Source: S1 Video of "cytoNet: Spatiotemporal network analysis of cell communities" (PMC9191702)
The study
The authors present cytoNet, a cloud-based tool that turns microscope images into networks of neighbouring cells, and use it to ask how a cell's community relates to its behaviour. One of the test cases is human neural progenitor cells differentiating in culture.

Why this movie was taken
It is the sparse (low-density) culture in a set filmed at different plating densities. The cells are ReNCell VM human neural progenitors carrying FUCCI cell cycle reporters, filmed on laminin after growth factors (bFGF and EGF) were withdrawn to start differentiation. Magenta is Cdt1-mCherry, marking nuclei in G1; green is Geminin-Venus, marking nuclei in S/G2/M. The authors class nuclei with neither colour as quiescent. A third reporter, H2B-Cerulean, marks all nuclei but is not listed among the colours shown. Single panel, widefield fluorescence, 20X objective, one image every 10 min; the clock at top right runs from 11:0 to 57:50 hrs in the usable frames. No scale bar is visible.

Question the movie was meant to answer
How do the cell cycle phases of neighbouring progenitors compare over time in a sparse culture?

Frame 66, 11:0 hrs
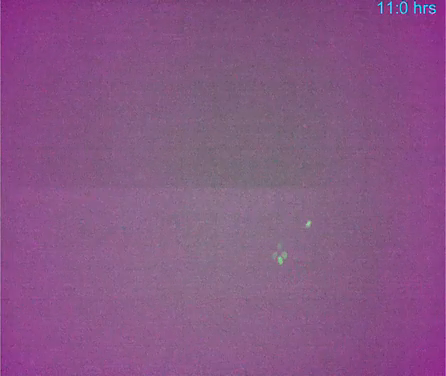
Human neural progenitors sit on laminin without bFGF and EGF, the mitogens that normally sustain cyclin D–CDK activity and drive them through G1. After withdrawal, these cells are expected to leave the cycle gradually and differentiate into neurons and glia. The FUCCI reporters follow this through timed proteolysis: SCF-Skp2 removes the Cdt1 fragment as S phase begins, so Cdt1-mCherry marks G1, while APC/C destroys Geminin from late mitosis through G1, so Geminin-Venus builds up only in S/G2/M. The experiment asks whether neighbours share cycle phase when cells are sparse and contacts, such as Notch–Delta or cadherin signalling, are few.

At 11 h, some progenitors are still cycling despite the missing mitogens. Four nuclei in a tight group carry Geminin-Venus, and a fifth, about as bright as the strongest of them, lies a few nuclear widths away. Within the group the signal is graded, from one strong nucleus through two weaker ones to one barely detectable, which suggests different distances into S/G2, although expression level or focus could contribute. The group may be sister cells and cousins from recent divisions, whose shared ancestry could by itself align their cycles. No G1 nucleus stands out. Phase contrast of the same field adds only a small rounded body on the group's flank, without either reporter, which could be quiescent or dying.

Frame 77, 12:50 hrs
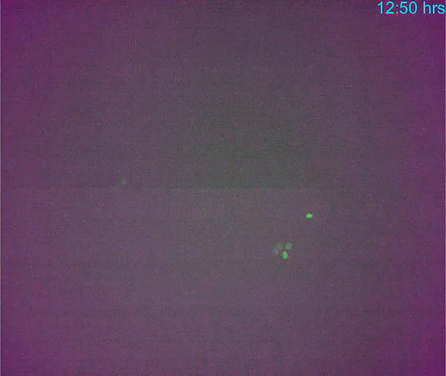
The progenitors keep crawling while they stay in S/G2, so losing mitogens has stopped neither movement nor the cycle already under way. The lone Geminin-positive cell moves several nuclear lengths away from the group by 11:40, lingers until about 12:30, then comes partway back. Such reversals suggest exploratory migration, probably integrin-based traction on laminin with actomyosin pulling the nucleus along, rather than steady attraction or repulsion. The four grouped nuclei shuffle around one another but stay together, consistent with cadherin adhesion or simply slow dispersal of relatives.

All five nuclei keep Geminin and none divides, as expected if APC/C-Cdh1 stays off through an S/G2 that typically lasts hours. The group's gradation also persists, so focus flicker is a less likely explanation, though expression differences remain possible. Far from the group, a faint nucleus now shows weak Geminin, perhaps a cell early in S phase, although the lower background at 12:50 also makes weak signal easier to see.

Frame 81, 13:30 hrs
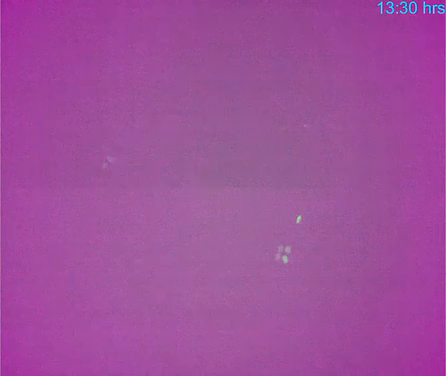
The progenitors are still migrating within S/G2, and no Geminin-positive nucleus completes the cycle. The lone cell comes closer to the group until about 13:10, then slides sideways at a nearly constant distance, and the long axis of its nucleus swings from crosswise to pointing at the group. The axis therefore follows the cell's shape rather than its path, which runs sideways. Phase contrast of the same field shows why: the cell, rounded at 12:50, stretches into a bipolar form by 13:10 with one thin process reaching the group. Its cytoskeleton, coupled to the nuclear envelope, probably pulls the nucleus into line with that process. This is contact, though not yet proof of attraction.

The four grouped nuclei hold nearly the same arrangement and gradation, and none divides. Their paler look at 13:30 coincides with a field-wide rise in mCherry background, so it shows neither Geminin loss nor Cdt1 return.

The distant faint nucleus now appears as one of two that travel together inside a small cluster of cells, probably sisters or neighbours, though no mitosis was seen. Their signal is weak, but the authors' classification also places both in S/G2/M.

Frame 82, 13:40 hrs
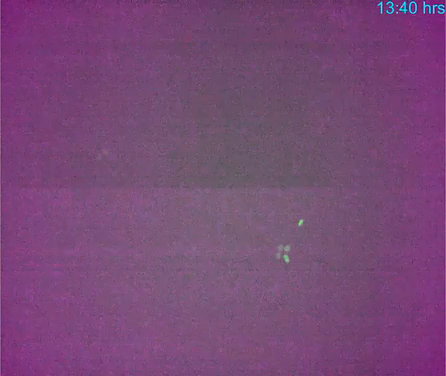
The progenitors remain in S/G2 and still motile, with no division in this ten-minute step. The distant pair moves most, both nuclei travelling about a nuclear length in the same direction with their spacing nearly unchanged, while the group of four stays put, so this is not whole-field drift. Phase contrast of the same field shows that the pair belongs to a cluster of several cells with shared edges and long processes, so the two move because the cluster moves, probably held by adhesions and pulled by its leading processes.

The lone Geminin-positive cell advances only about half a nuclear length toward the group, and its nucleus still points along the process that joins it to them rather than along the step.

In the group, the brightest Geminin nucleus looks longer and narrower, perhaps from cytoskeletal stretching as its cell spreads or shifts; it shows no sign of the rounding expected at mitosis. The group's Geminin stands out again as the mCherry background falls, supporting the view that the paleness at 13:30 was not reporter loss.

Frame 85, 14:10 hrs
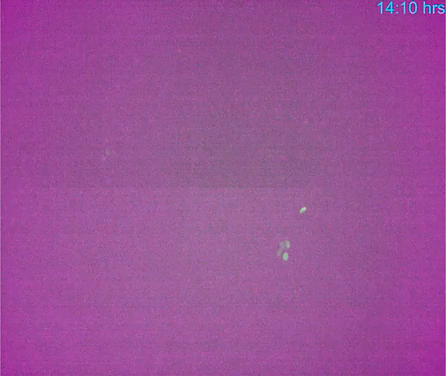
The lone progenitor migrates away from the group while still in S/G2. Its Geminin-positive nucleus covers about one and a half nuclear lengths in half an hour, tilting from step to step, and the gap between nuclei widens. The cell has not let go, however: phase contrast of the same field shows its thin trailing process stretched back to the group throughout, so the nucleus moves out along a cell body that still touches its neighbours.

The group stays cohesive but repacks: its two weakest nuclei come close enough to look nearly merged by 14:00 and remain crowded, probably because their cells are sliding against or slightly over one another. The strongest nucleus returns to a shorter oval, so its narrowing at 13:40 was transient and probably reflected passing cytoskeletal strain. This shortening alone does not indicate mitosis; no nucleus divides or loses Geminin. The whitish cast at 14:10 accompanies a field-wide mCherry background rise, so it does not show Cdt1 return.

The distant pair stays together but partly retraces its path, making sustained directed travel less likely.

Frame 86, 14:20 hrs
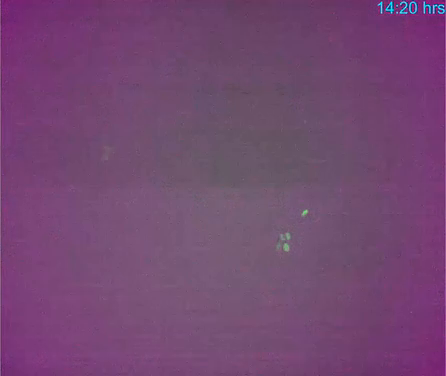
The four grouped progenitors move together, which is better evidence for mechanical coupling than their mere proximity was. Within ten minutes their nuclei travel about a nuclear length toward the lone cell and largely keep their arrangement. The lone Geminin-positive nucleus moves a shorter distance the opposite way, and the distant pair barely shifts, so stage drift cannot explain it. In phase contrast of the same field a thin process still joins the lone cell to the group, so the two sides are probably being drawn together by tension along that link while the group's processes on the far side lengthen; traction by a group cell on laminin could do the same.

The gap to the lone cell narrows, so its retreat was short-lived, but one step does not show attraction. The weakest nucleus lags, reopening the space between the two nuclei that had nearly merged; their crowding was temporary, with no sign of fusion or division.

All five nuclei retain Geminin, consistent with APC/C-Cdh1 staying off. The whitish cast fades with the mCherry background, further evidence that it was not returning Cdt1.

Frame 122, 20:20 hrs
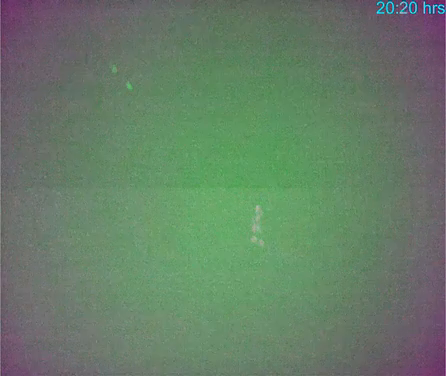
The grouped progenitors leave S/G2/M one after another, spread over about two and a half hours. The first weak nucleus loses Geminin by 15:00; the second brightest swells, rounds and loses it at about 15:50; the other weak one follows by 16:40. The strongest swells into a bright round nucleus at 17:10 to 17:20, splits into two small Geminin-positive nuclei at 17:30, and both are dark by 17:40, as APC/C clears Geminin at mitotic exit. Cdt1-mCherry appears from about 16:20, and by 20:20 at least five Cdt1-positive nuclei form a loose column where four Geminin nuclei sat. Shared ancestry could explain this near-synchrony as well as contact signalling. Exit order does not follow brightness, so weaker Geminin was not simply earlier S/G2; expression probably differs.

The lone cell divides on its own. It wanders far from the group, rounds up from 19:30 and splits at 20:00 into two cells that still share a trace of Geminin and have lost it ten minutes later. Progress through mitosis therefore needs no neighbour.

The distant cluster, including the earlier pair, now shows two distinct Geminin nuclei, although a brighter Geminin-channel background may exaggerate the gain.

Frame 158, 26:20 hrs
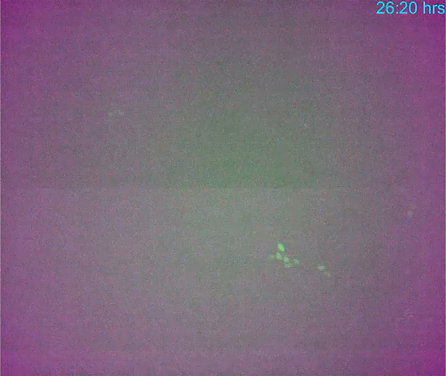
The grouped progenitors go round again: after only a few hours in G1, they re-enter S phase despite the missing mitogens. Weak Geminin returns in two nuclei by 21:20 to 21:40, about six hours after the first of their mothers left S/G2/M, while cells beside them still carry Cdt1 at 23:20; most of the group is Geminin-positive by 25:20. That mix within single frames argues against a display effect and shows near-synchrony with a spread of hours. Probably the daughters inherited CDK2 activity and cyclin D, and v-myc, with which this line was immortalised (PMC1888696), may ease G1 further. Shared ancestry could also align them.

About eight nuclei are now distinguishable, as expected if all four divided. Two have moved apart from the rest, yet they too carry Geminin, so phase similarity outlasts close contact.

The lone cell's two daughters, followed without a break in phase contrast of the same field, gain Cdt1 together at about 22:20 and both lose most of it by about 26:00.

The distant cells instead leave S/G2/M: one Geminin nucleus swells and disappears by 21:20, the other rounds up at 23:20 and is dark by 24:00. Both losses fit mitosis, though the daughters are not resolved.

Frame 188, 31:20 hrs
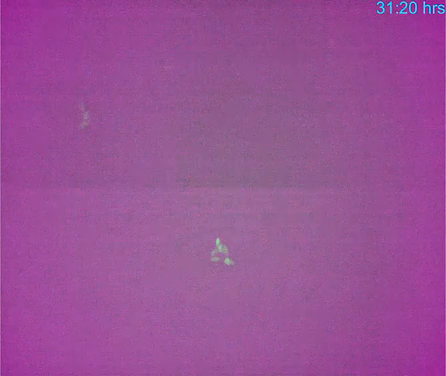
The group's progenitors stay mostly in S/G2 while migrating as a loosely linked chain, and one probably reaches mitosis at the end. The two outliers rejoin by 27:10, the cells string out by 28:50, and a leading pair then nearly stalls while the rear closes up, drawing the group into a tight cluster by 30:30. This suggests that contacts repeatedly form and yield, with traction on laminin stretching the chain and cadherin adhesion or contraction gathering it in, so my earlier note that cohesion was loosening was premature.

Eight Geminin nuclei can be counted from 27:40 to about 30:20, so all four founders had divided. From 31:00 about seven remain, and phase contrast shows a bright, rounded cell inside the cluster at 30:30 to 30:50; one member has probably divided and lost Geminin. The pale nuclei at 31:20 coincide with an mCherry background rise and do not establish Cdt1 return.

The lone cell's two daughters turn weakly Geminin-positive by 26:40, still side by side, then separate and crawl out of the field by about 30:00. They enter S phase together without contact with the group, which favours shared ancestry. The distant faint cells also scatter and regather; one carries modest Geminin at 29:40.

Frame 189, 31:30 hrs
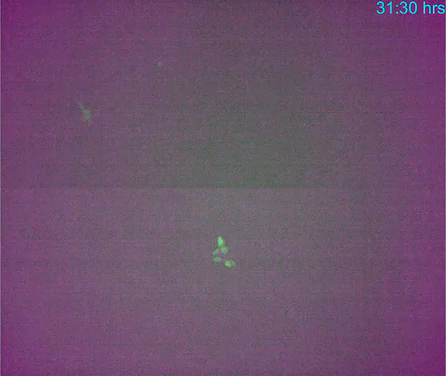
The grouped progenitors remain largely in S/G2, with APC/C-Cdh1 presumably still off in most. Geminin stands out in about seven nuclei, some overlapping, once the mCherry background falls, and none of these carries clear Cdt1, so the paleness at 31:20 was not a return to G1. The sharper signal is no evidence of a rise in Geminin over ten minutes either.

The group has nearly stopped travelling and keeps its compact arrangement, each nucleus shifting by only a fraction of its length. This fits cells held by mutual contacts while they make small adjustments, although a pause in traction would look the same. The tip looks broader because a neighbouring nucleus has slid against it, and the nucleus just below it looks round and swollen, which may mean that this cell is approaching mitosis; no division is resolved in this step.

The distant cells move more: the faint nuclei, strung out before, draw closer together, and one looks elongated, probably from squeezing past its neighbours. Their signal is too weak to assign a phase.

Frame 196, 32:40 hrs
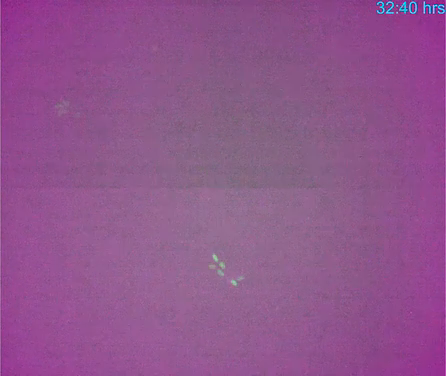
The group starts to leave S/G2 cell by cell while it resumes migration. The swollen nucleus beside the tip is still Geminin-positive at 31:40 and dark at 31:50, as expected when APC/C destroys Geminin at mitosis, leaving six Geminin nuclei that stay traceable to 32:40. At the same time weak Cdt1-mCherry appears in the gap between the nuclei and persists beside the trailing pair. It comes too soon to belong to that cell's daughters, so it probably marks daughters of a cell that lost Geminin about an hour earlier, now in G1.

The group barely moves until 31:50, then shifts by more than a nuclear length by 32:10, so its near-stall was a brief pause. After that the cells mainly repack, the trailing nuclei regain spacing, and one progenitor slides along the tip nucleus and then past it. Probably traction from some cells is shared through adhesions that yield enough for neighbours to change places.

The distant cells travel in a different direction, ruling out simple stage drift. Most shift together by 32:10, leaving one behind that later comes partway back toward them, consistent with loose, reversible contacts. Their cycle phase remains uncertain.

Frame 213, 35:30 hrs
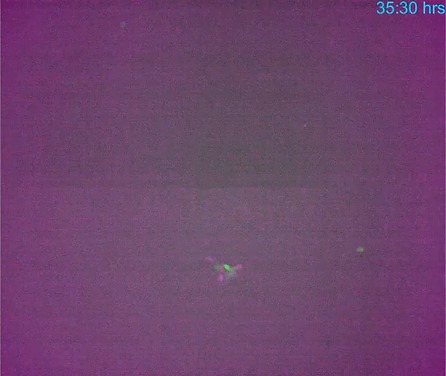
The group's progenitors are now clearly in mixed cycle phases, so the near-synchrony is breaking down even though the cells stay close. Two Cdt1-mCherry nuclei lie among six Geminin-positive ones at 33:10 and three or four by 34:20. By 35:30 at least three carry Cdt1 around one strongly Geminin-positive nucleus, while the other Geminin signals are weak. The mCherry background falls overall, so these nuclei are genuinely in G1. They are best read as daughters: the group fell from eight Geminin nuclei to six by 31:50, and the new G1 nuclei appear from that time, rising to about twice the number lost. Probably APC/C then switches on in more cells, although no splitting nucleus is resolved here.

The group stretches into a chain by 34:10 and gathers again by 35:30, repeating its earlier yielding and regathering.

A cell with modest Geminin enters from the field edge. It looks solitary in fluorescence, but phase contrast of the same field shows a second, reporter-dim cell joined to it by a thin process, so it is not without contact. The distant faint cluster scatters and its signal is no longer seen by 35:00, so its phase remains unknown.

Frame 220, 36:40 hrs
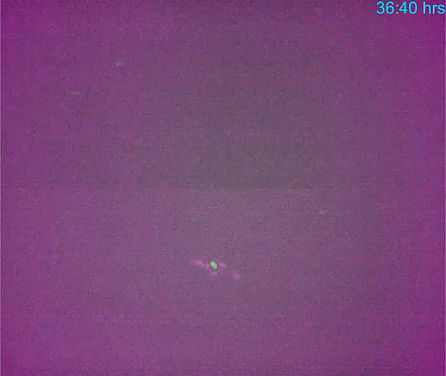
The group's progenitors finish moving into G1, except for one that stays in S/G2/M among them. The weaker Geminin signals at 35:30 dwindle to a trace beside one Cdt1 nucleus by 35:50, and are gone by 36:10 even though the mCherry background is low, so masking does not explain the loss. About five Cdt1-positive nuclei then surround one strongly Geminin-positive nucleus, which tilts but neither dims nor splits. Probably APC/C has cleared Geminin from the others within a few hours of one another, leaving one lagging relative. Contact with G1 neighbours evidently does not force an immediate phase match.

The cell that entered from the edge divides. Its Geminin nucleus becomes round and paler at 35:50, and at 36:10 phase contrast shows two round daughters beside its dim companion, while the Geminin there is faint and lobed and then fades. Such abrupt loss fits APC/C-driven destruction at mitosis; no Cdt1 is clear in the daughters yet. The companion keeps a weak Geminin signal, so it is probably in S/G2/M.

Faint distant cells are visible again, so they had not necessarily left or died; their phase remains unknown.

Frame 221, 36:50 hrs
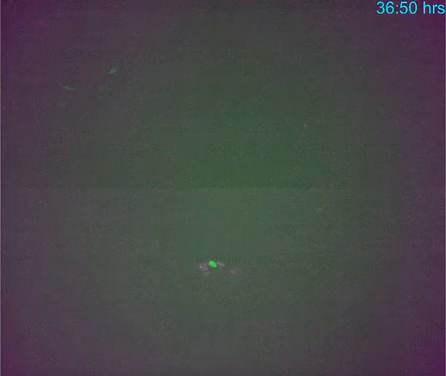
The group keeps its mixed cycle state: one progenitor stays in S/G2/M among relatives in G1. Its nucleus remains compact and strongly Geminin-positive, so APC/C-Cdh1 is presumably still off there, and it shows no splitting or Geminin loss. The flanking nuclei keep a weaker Cdt1-mCherry tint. Their paling accompanies a field-wide fall in mCherry background, so it does not show Cdt1 destruction or S-phase entry.

The G1 cells are still motile. The outer nuclei on both sides shift inward while the Geminin-positive nucleus barely moves, and one of them changes from elongated to rounder. Probably the cells are relaxing or pulling together through adhesions; rounding in a Cdt1-positive nucleus is not evidence of mitosis.

The two distant cells each move about a nuclear length in different directions, suggesting independent crawling at this step. They now look weakly Geminin-positive, but the background has shifted the same way, so S-phase entry remains unproven.

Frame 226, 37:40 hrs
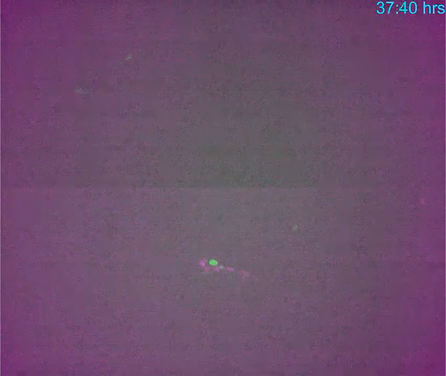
The group holds its split cycle state: one progenitor remains in S/G2/M while its close neighbours stay in G1. Its nucleus keeps strong Geminin and changes tilt and shape without splitting, so APC/C-Cdh1 is presumably still off. Cdt1-mCherry stays clear in a flanking nucleus at 37:10 and 37:20 when the background is low, supporting the view that the earlier paling was not Cdt1 loss.

The G1 cells on the other side string out into a short chain by 37:30, while the Geminin-positive nucleus stays almost in place. Probably the outer cells pull on laminin while adhesions let the group stretch again.

A faint, weakly Geminin-positive cell beyond this chain makes small back-and-forth moves, then travels over two nuclear lengths toward the group in the last ten minutes. Phase contrast shows that it is the companion of the cell that divided at 36:10, not one of its daughters, which are separate cells still linked to it by processes; one step does not show attraction. A Cdt1-positive nucleus comes into view near the field edge at 37:30 and moves inward, suggesting a G1 cell without close visible neighbours. The distant cells' phase remains unproven.

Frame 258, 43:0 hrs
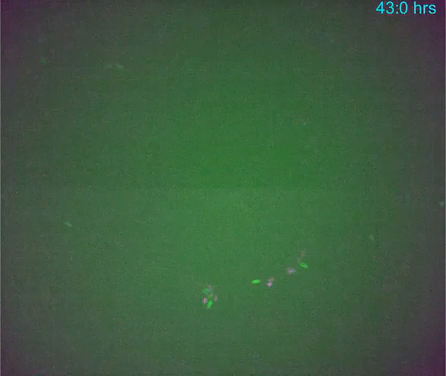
The group's progenitors start another round of the cycle and shift which of them are out of step. The lagging cell divides: its strongly Geminin-positive nucleus is bright and round until 40:30, is replaced at 40:40 by weaker Geminin nuclei strung along the chain, probably its two daughters, and these are nearly dark by 41:00, as APC/C-driven Geminin destruction would produce. Meanwhile, weak Geminin appears in trailing neighbours by about 40:00 and strengthens in several nuclei by 42:10. Cdt1-positive nuclei in the same frames argue that this is S-phase entry, not just the rising Geminin-channel background. If these cells include the earlier G1 relatives, their G1 again lasted only hours, so mitogen loss has not yet imposed arrest.

By 43:00 the nuclei separate into a compact cluster and a looser string, each with mixed phases. The cells do not break apart: phase contrast shows long thin processes still bridging the gap, so traction is stretching links rather than snapping them. The approaching faint cell joins the string's outer end by 41:10 with clear Geminin, and one Cdt1-positive daughter of the cell that divided at 36:10 comes with it. The other distant cells remain uncertain.

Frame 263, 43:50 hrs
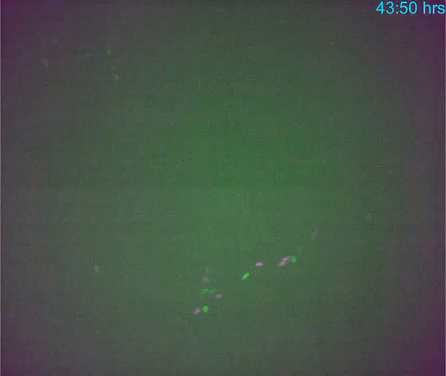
The progenitors keep their mixed cycle phases while changing neighbours, so local phase combinations reflect cell mixing as well as cycle progression. In the string, two adjacent Cdt1-positive G1 nuclei separate by 43:10. One stays near the inner Geminin-positive cell, while the other crosses the gap and joins the outer G1 and S/G2/M cells by 43:30. In phase contrast of the same field the string stays joined by thin processes, so the nucleus and cell body probably move along existing links rather than breaking free. If the two are sisters, they are dispersing within G1.

The compact cluster loosens at the same time, resolving at least three Geminin-positive nuclei among Cdt1-positive ones. Its lowest Geminin nucleus becomes rounder, but without splitting or losing reporter, so mitosis is unproven. The gap between the nuclei of cluster and string narrows.

A faint cell beyond the string moves outward, having shown a weak Cdt1 tint at 43:20. A distant cell travels several nuclear lengths steadily toward the cluster's side, showing persistent migration; only a small rounded body rides with it, and its weak Geminin suggests S/G2/M.

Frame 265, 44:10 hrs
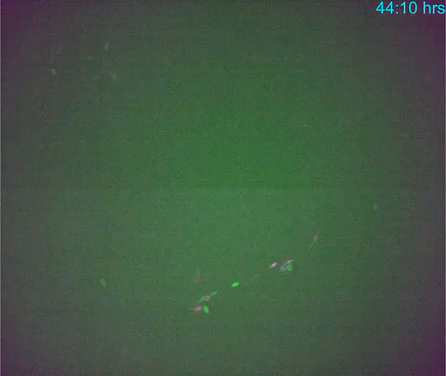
The progenitors are sorting into new neighbourhoods faster than their cycle phases change. The string's inner Geminin-positive cell moves steadily toward the compact cluster, while the Cdt1-positive cell beside it first stays put, then travels about two nuclear lengths to join the outer cells by 44:10. Their separation suggests that traction on laminin overcame a weak contact. This G1 cell follows the one that crossed earlier, so if they are sisters, the dispersal I suggested was only temporary.

Within the cluster, a Cdt1-positive nucleus slips between two Geminin-positive ones, mixing phases further. The lowest Geminin nucleus, rounded earlier, lengthens again without splitting, making mitotic rounding unlikely.

One outer G1 nucleus pales, possibly through Cdt1 destruction at S-phase entry, but overlap or focus could also explain it. Beyond the string, the faint cell's clearer Cdt1 supports G1. The distant migrating cell keeps its heading and looks modestly Geminin-positive, suggesting S/G2/M without visible neighbours.

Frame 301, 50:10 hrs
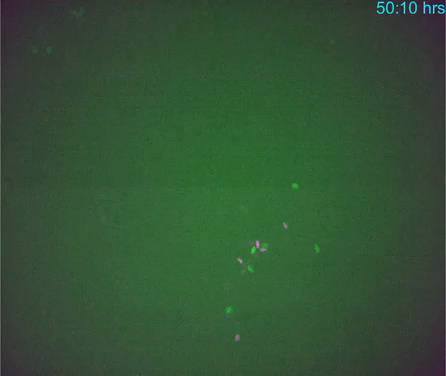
The progenitors regather into one community without aligning their cycles. Cluster and string, still linked by thin processes in phase contrast, move toward each other, meet by 47:10 and pack together by 48:10, then loosen again, with Cdt1-positive G1 nuclei beside Geminin-positive S/G2/M nuclei throughout. So renewed closeness has not imposed a shared phase within hours; relatives from several divisions have probably drifted out of step.

One G1 cell lags at the rear, catches up by about 48:30, then falls behind again, keeping Cdt1 for the whole six hours. That may mean G1 is lengthening as mitogen-derived CDK activity runs down, or that this cell is leaving the cycle. Two Geminin nuclei round up side by side at 47:00; one is no longer seen at 47:20, but overlap and mitosis cannot be told apart.

A G1 cell and a pair of weakly Geminin-positive cells wander outward, then back. The pair are the sisters born at 36:10, followed through phase contrast: both had turned from Cdt1 to Geminin by about 46:00, although hours of that time were spent apart. They part again at 48:30 and one joins the group by 50:00. A lone Geminin-positive cell migrates in from the distant side, while the other migrating cell turns and leaves the field.

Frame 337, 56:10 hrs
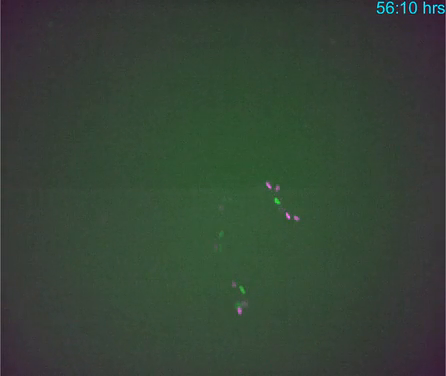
The progenitors' nuclei settle into two communities, each with a mix of phases, and two sisters in the upper one divide almost together. Cells loosen by 52:10 and gather at two centres by 54:10, both with Cdt1-positive G1 beside Geminin-positive S/G2/M nuclei. A long process still bridges the two in phase contrast, so they are separated rather than detached.

Of three Geminin nuclei in the upper community, two belong to the sisters born at 36:10. One had been in the group since 50:00; the other wandered beside G1 cells and rejoined only by 54:50. Both cells round up at 55:00, their Geminin swells and weakens, one has split into two round cells at 55:20, and both nuclei are dark by 55:30, as APC/C destruction at mitosis predicts. Dividing within about ten minutes of each other after some 19 hours, and after hours among different neighbours, they argue for inherited timing; in other cells too, sisters correlate strongly in cycle length (PMC12271079). The third Geminin nucleus stays strong and the four Cdt1 nuclei do not change phase with them.

The outer G1 cell wanders toward the field edge, turns back and joins the lower community by 54:10, still Cdt1-positive. That supports a lengthening G1 in some cells, although others still cycle.

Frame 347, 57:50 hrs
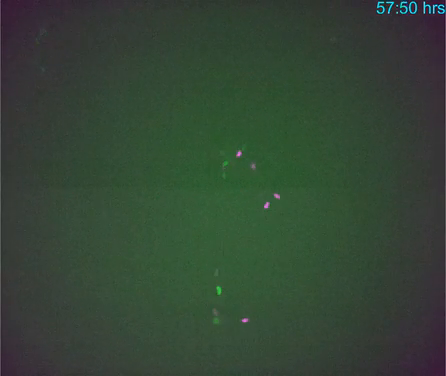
The last strongly Geminin-positive progenitor in the upper community divides, about 57 hours into the record. Its nucleus turns from oval to round and stays bright at 57:00, is reduced to two faint spots about a nuclear length apart at 57:10, probably its daughters, and is no longer seen at 57:20. The Geminin-channel background is higher by then, so this is not fading of the display; APC/C-driven Geminin destruction at mitosis is the likely cause. The four Cdt1-positive neighbours simply persist, so they remain in G1 and are not its progeny.

The G1 remainder does not stay uniform for long. Faint cells with weak Geminin, previously strung along the process between the communities, migrate steadily to the upper G1 cells by 57:50, so migration itself restores mixed neighbourhoods.

In the lower community, one cell keeps strong Geminin without splitting. Its Cdt1-positive neighbour, probably the same cell that has held Cdt1 since at least 44:10, crawls several nuclear lengths away by 57:00, then comes partway back on a thin process that still joins it to the others. Some cells therefore still cycle without mitogens, while at least one appears to hold G1 for more than half a day.

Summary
Human neural progenitors deprived of bFGF and EGF keep cycling and crawling for over two days. The reporters follow timed proteolysis: SCF-Skp2 removes the Cdt1 fragment from S phase, and APC/C clears Geminin from late mitosis through G1. At 11:00, four grouped cells and a lone neighbour carry Geminin. The four leave S/G2/M one by one between about 15:00 and 17:30, the last visibly splitting, and the lone cell divides on its own at 20:00. The group re-enters S phase from about 21:20, and eight Geminin nuclei are present by 27:40. These drop to six by 31:50 as new G1 nuclei appear; most are in G1 by 36:10, while one lags until it divides at 40:40. Renewed Geminin from about 40:00 marks a further round. Meanwhile nuclei spread into a chain, separate by 43:00, regather near 48:10 and separate again by 54:10, although phase contrast shows thin processes still bridging the cells, so traction stretches contacts more than it breaks them. By 57:50, strongly Cdt1-positive cells sit near Geminin-positive ones. Some cells hold G1 longer, but neither arrest nor differentiation is established.

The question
The movie answers partly. Neighbouring progenitors look similar in phase early: the group shares Geminin at 11:00 and 14:20, enters G1 within about two and a half hours, and is wholly Geminin-positive at 27:40. From about 31:50 phases diverge, and neighbours are mixed at 33:10, 36:40, 43:00, 48:10 and 57:50, so contact does not align them within hours. Ancestry is the better predictor here. The lone cell's two daughters gain Cdt1 and then Geminin together, far from the group. Two sisters born at 36:10 divide within about ten minutes of each other near 55:20, after hours among different neighbours, whose phases do not change with them. In other cells, sisters likewise correlate strongly in cycle length, while mothers and cousins do so less (PMC12271079). The early similarity of the group is therefore what a young clone losing synchrony would show. One field with few cells, several unresolved divisions and hard-to-detect quiescent cells cannot exclude a role for contact or show an effect of density.

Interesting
1. Geminin-positive cells persist to 57:50, and divisions are seen at 17:30, 20:00, 36:10 and 55:20. Progenitors may inherit enough CDK activity to cycle without mitogens, make their own growth signals, or be driven by the v-myc used to immortalise this line (PMC1888696). In bulk ReNcell VM cultures Ki67 falls more than tenfold within three days of withdrawal (PMC6380223), so this field may show the last cycles before exit. I am confident that cycling continues, but unsure of the cause. A CDK2 sensor with lineage tracking, plus FGFR/EGFR or MEK inhibitors, would test this.

2. Some cells hold Cdt1 for many hours late on, one from at least 44:10 to 53:30 and probably to the end, while others nearby still cycle. This could be G1 lengthening before differentiation, or two fates among relatives. I am confident of the persistence and unsure of its meaning. Tracking with H2B-Cerulean, then staining for p27, Ki67, βIII-tubulin and GFAP, would tell.

3. Communities repeatedly stretch and regather, and wandering cells return. Thin processes often link them while their nuclei are far apart, so tethering could bring them back; attraction or chance encounters are alternatives. I am confident of the movements and of the processes, not of their pull. Cutting processes by laser, comparing tracks with random-walk simulations, and blocking N-cadherin or chemokine receptors would separate these.

